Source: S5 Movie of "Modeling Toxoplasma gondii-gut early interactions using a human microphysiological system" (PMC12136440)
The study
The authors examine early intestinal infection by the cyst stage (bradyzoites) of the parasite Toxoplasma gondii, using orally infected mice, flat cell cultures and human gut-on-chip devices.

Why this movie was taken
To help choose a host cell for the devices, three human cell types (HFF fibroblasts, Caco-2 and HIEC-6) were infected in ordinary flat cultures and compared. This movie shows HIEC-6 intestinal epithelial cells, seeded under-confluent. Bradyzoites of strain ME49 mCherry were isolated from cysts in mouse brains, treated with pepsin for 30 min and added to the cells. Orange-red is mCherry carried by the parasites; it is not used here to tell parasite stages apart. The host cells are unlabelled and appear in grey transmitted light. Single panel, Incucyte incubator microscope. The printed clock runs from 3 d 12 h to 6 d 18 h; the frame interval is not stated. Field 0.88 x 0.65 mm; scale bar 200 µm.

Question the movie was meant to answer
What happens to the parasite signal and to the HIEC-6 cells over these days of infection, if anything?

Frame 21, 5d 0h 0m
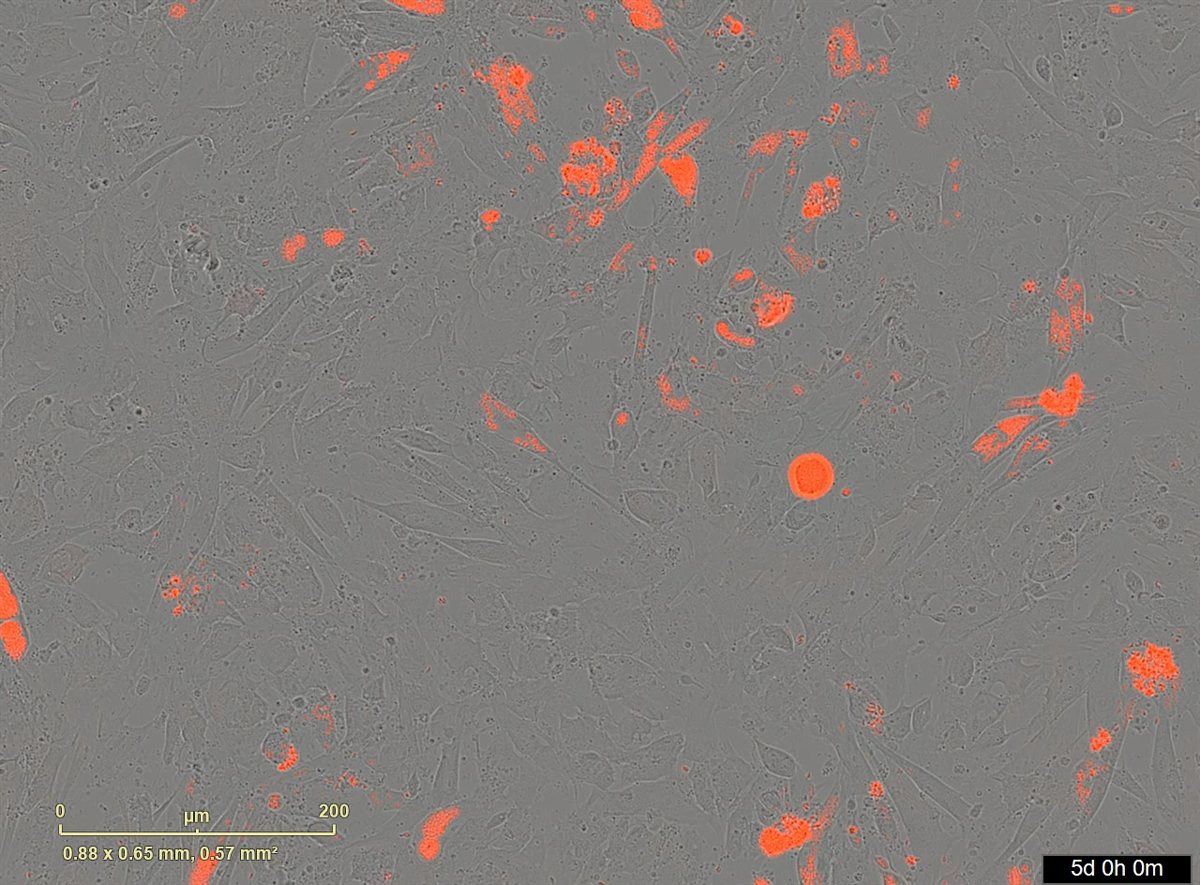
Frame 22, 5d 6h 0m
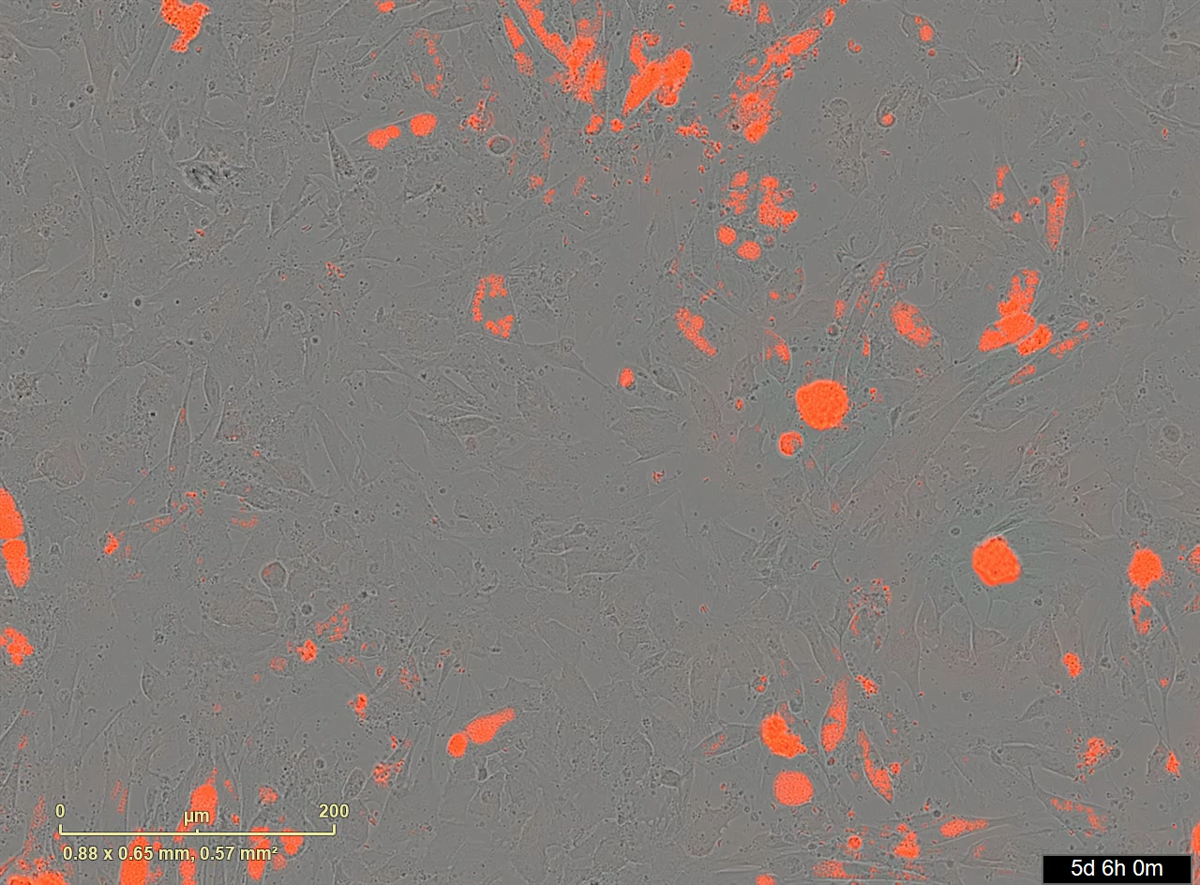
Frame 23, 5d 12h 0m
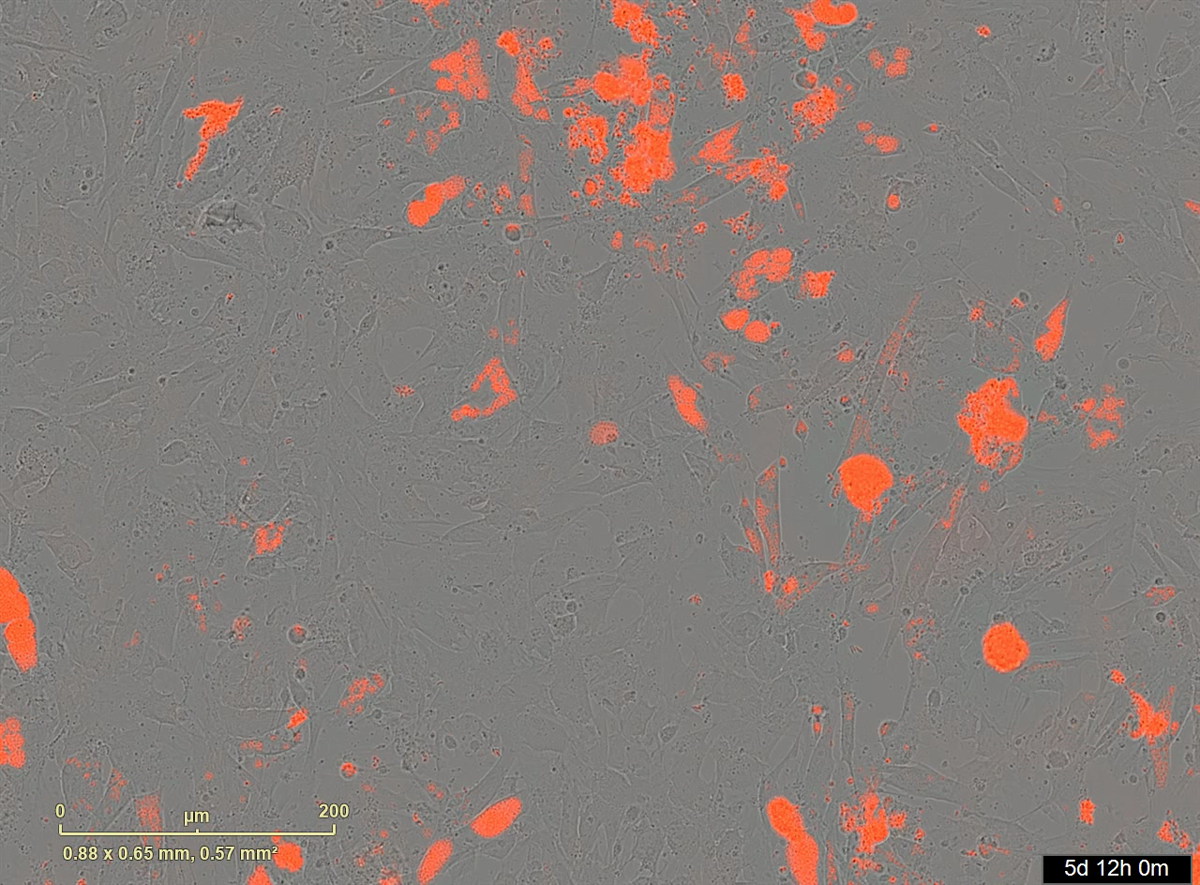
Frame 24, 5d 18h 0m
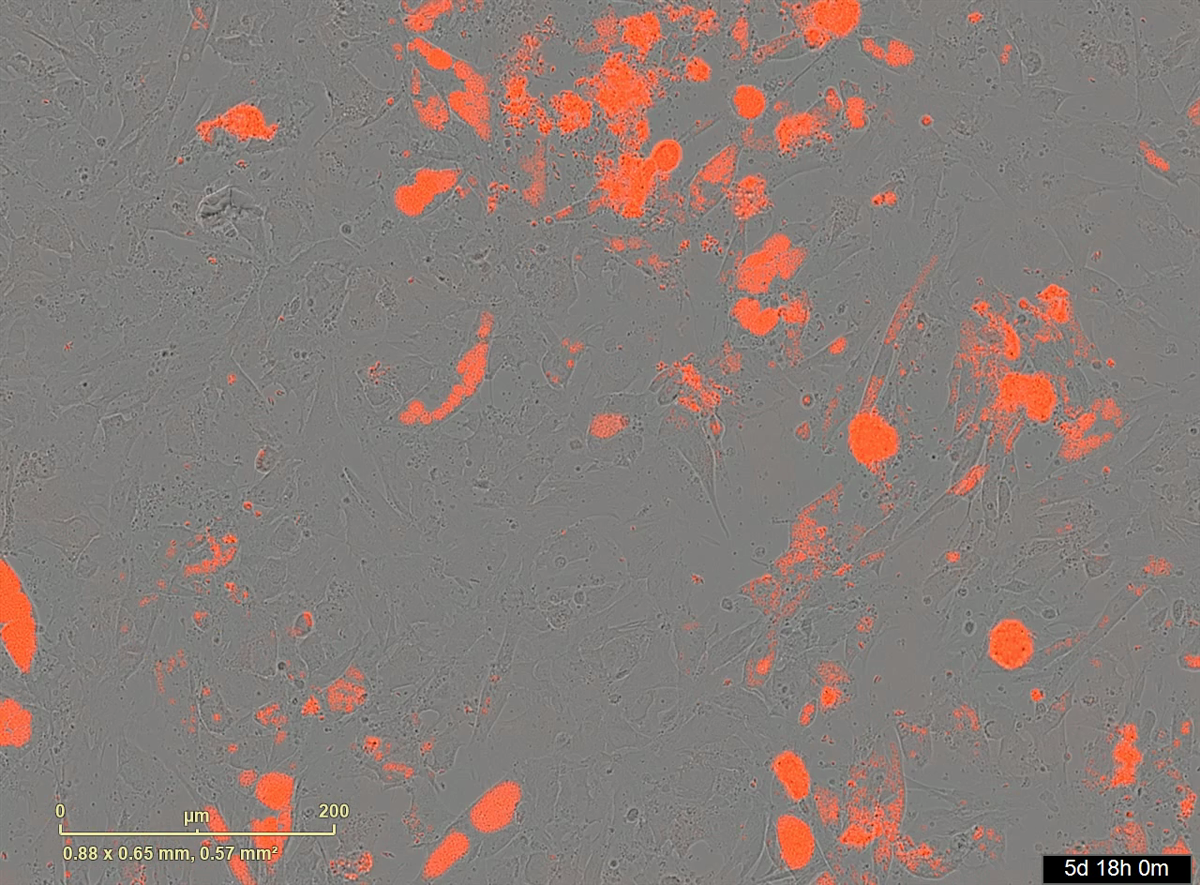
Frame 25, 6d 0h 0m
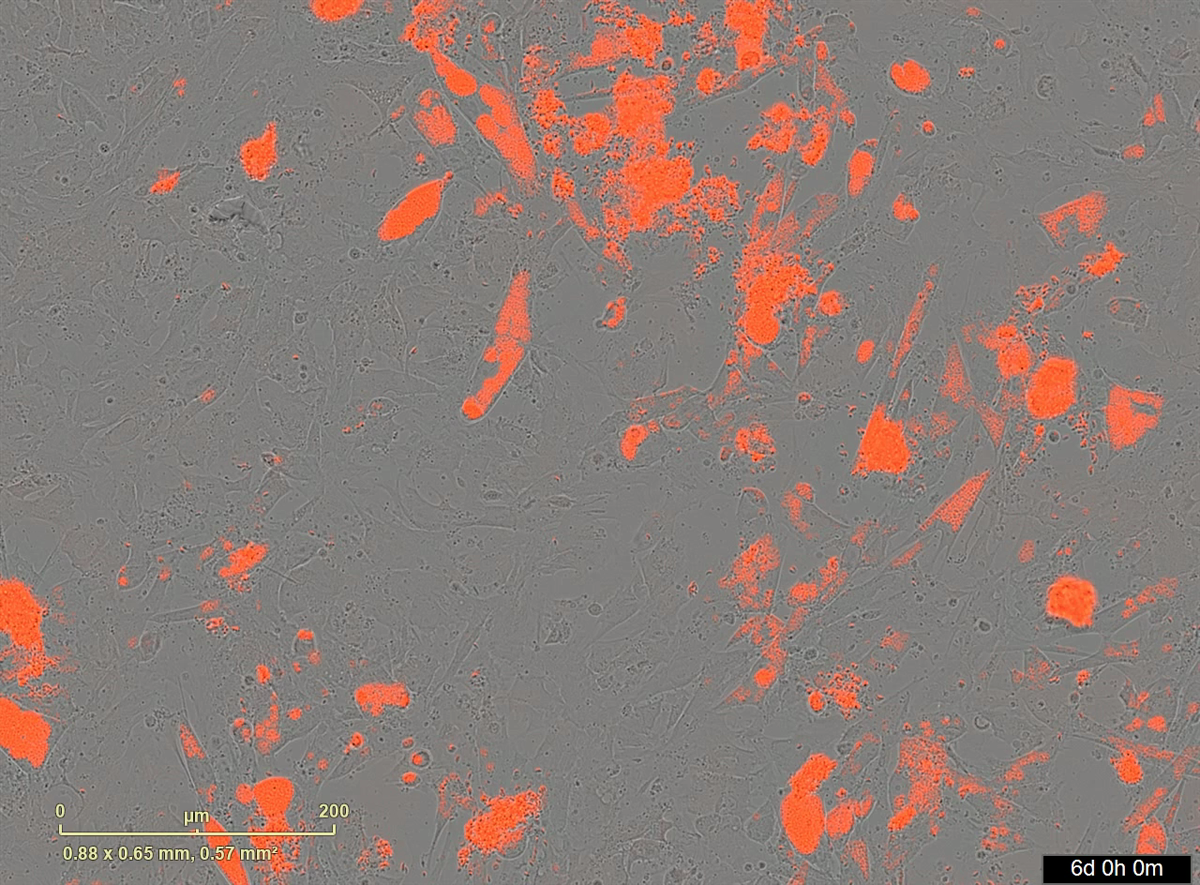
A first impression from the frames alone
One small packed body that appears within six hours may have founded the isolated left-hand infection focus. Seen: at 4d 12h no parasites are visible here. At 4d 18h one compact, round, fully loaded body (roughly 15 µm by eye) is present, and at 5d 0h a loose spray of grains lies at nearly the same place. Small clusters stay there, within a few tens of µm when registered by eye to the dark clump, until a large lobed mass occupies the spot at 6d 6h. That mass remains to 6d 18h, with newly infected cells just below it. Known: division cannot pack a body from nothing in six hours. Inference: a detached infected host or large parasite clump settled, burst and seeded a secondary focus. This links arrival, rupture and local infection at one site. It also changes the earlier reading of the 6d 6h mass, which may be a contraction or gathering of this focus rather than wholly a new arrival.

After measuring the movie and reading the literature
Packed parasite body appears; founder link not shown
One small, fully loaded parasite body does turn up within six hours in a clean patch of gut cells, but corrected alignment puts it about 50 micrometres from the spray said to be its remains, and nothing in the movie shows that it founded the later infection there.

The tests that would make this a founder story came out against it or could not be run. The body and the spray are not at the same place, rupture cannot be seen at six-hour sampling, and no host label links one cell to the next.

What is real is one event. At 4d12h the left patch of HIEC-6 cells holds no compact parasite signal. At 4d18h it holds one packed body 16 µm across. The nearest red object listed six hours before was 126 µm away and the image edge about 112 µm, while the one infected body I could follow moved 9-57 µm per step (eight steps). Parasites dividing about every six hours do not build such a body from nothing. It probably arrived loaded, though a cell out of focus is not excluded. How it came is untested.

The next link is weak. The first reader aligned frames to a dark clump that is moving debris. The HFF and Caco-2 wells shared the plate and similar stage offsets. Six of six estimates from them and from this movie put the spray 45-55 µm from the body. An infected cell could crawl that far and then burst, and the red areas are similar (211 and 250 µm2), so founding is not excluded. But another large body entered at the left edge and another patch lay below in the same interval.

The link to the lobed mass carries almost no information: by 6d6h, 81% of the lower-left region is within 50 µm of a cluster. Red signal around the site grows 2.2-fold in that step, but so do 18% of comparable windows, and a cluster was already there. Local growth or gathering and new arrival remain open. The stage offset jumps about 100 px in all three movies at this step. Plate handling may have moved cells, but I infer that; only one small body is lost here in the corrected count, which does not supply the mass.

With stage correction, sudden bodies number 8 of 103 in HIEC-6, 2 of 30 in HFF and 0 of 19 in Caco-2, and at least one of the eight is a crawling cell. Neither other movie shows the sequence. The paper plots only total mCherry area; S10A shows this very field without comment. Floating infected structures are mentioned there for EGS cysts. Verdict: one arrival seen, founder not supported.

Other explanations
1. The reader's founder: the body bursts and seeds the focus, with or without crawling first (about 15%). For: area similar before and after (211 vs 250 µm2); the spray looks like egress; the grains persist at the registered place in frame 22; 50 µm is within reach of an infected cell (steps up to 57 µm). Against: 45-55 µm offset, no rupture seen, other infected cells enter nearby in the same interval. 
2. Local growth or contraction makes the frame 26 mass (about 40% for the mass alone; compatible with any origin). For: a 1,293 px cluster already lay there; 18% of windows grow as much. Against: pure contraction adds no area, and the step is above the 75th percentile; cells rounding up or defocus could inflate it. 
3. New arrival makes most of the mass (about 40%). For: the shared offset jump at that step. Against: no flagged arrival, no adequate visible donor. 
4. The frame 20 body grew in place or was out of focus at frame 19 (about 10%). Against: a 16 µm body from no signal in 6 h, when recrudescing ME49EW divides about every 6 h (PMC10653814). Focus cannot be tested in one plane. 
5. Null, chance co-location: 81% of the lower-left region is within 50 µm of a cluster of at least 300 px at frame 26, and 33% at frame 21.

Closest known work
Nearest opened: PMC12136440 (source, passages and S7 Fig): free-floating EGS cyst structures, possibly detached hosts. Same: loose infected bodies. Differs: HFF, differentiation medium, no re-settling. 
PMC10653814 (opened, passages): ME49EW bradyzoite recrudescence in HFF and astrocytes, about 6 h division, nearby host invasion, plaque spread. Same: local lytic spread. Differs: no floating founder in passages read. 
PMC7343987 (opened, passages): infected host cells migrate more through IRE1. Same: infected hosts move. Differs: cell types; no focus founding. 
PMC8124513 (abstract opening only): uninfected cancer cells detach and reattach. 
PMC3516538 (abstract opening only): hypermigratory infected dendritic cells. 
What is left as new: one arrival of a loaded body in a HIEC-6 layer, a single event with mechanism unknown.

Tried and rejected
Phase correlation and fine patch voting: unreliable at 19-21. Dark clump as fiducial: it moves. HFF and Caco-2 detector without stage correction: invalid at jump steps; replaced by a check. My claim that two bodies vanished to feed the mass: withdrawn to one small body. My claim that x2.2 local growth rules out local gathering: withdrawn, 18% of windows match it. Searches for floating infected cells founding foci: no direct match.

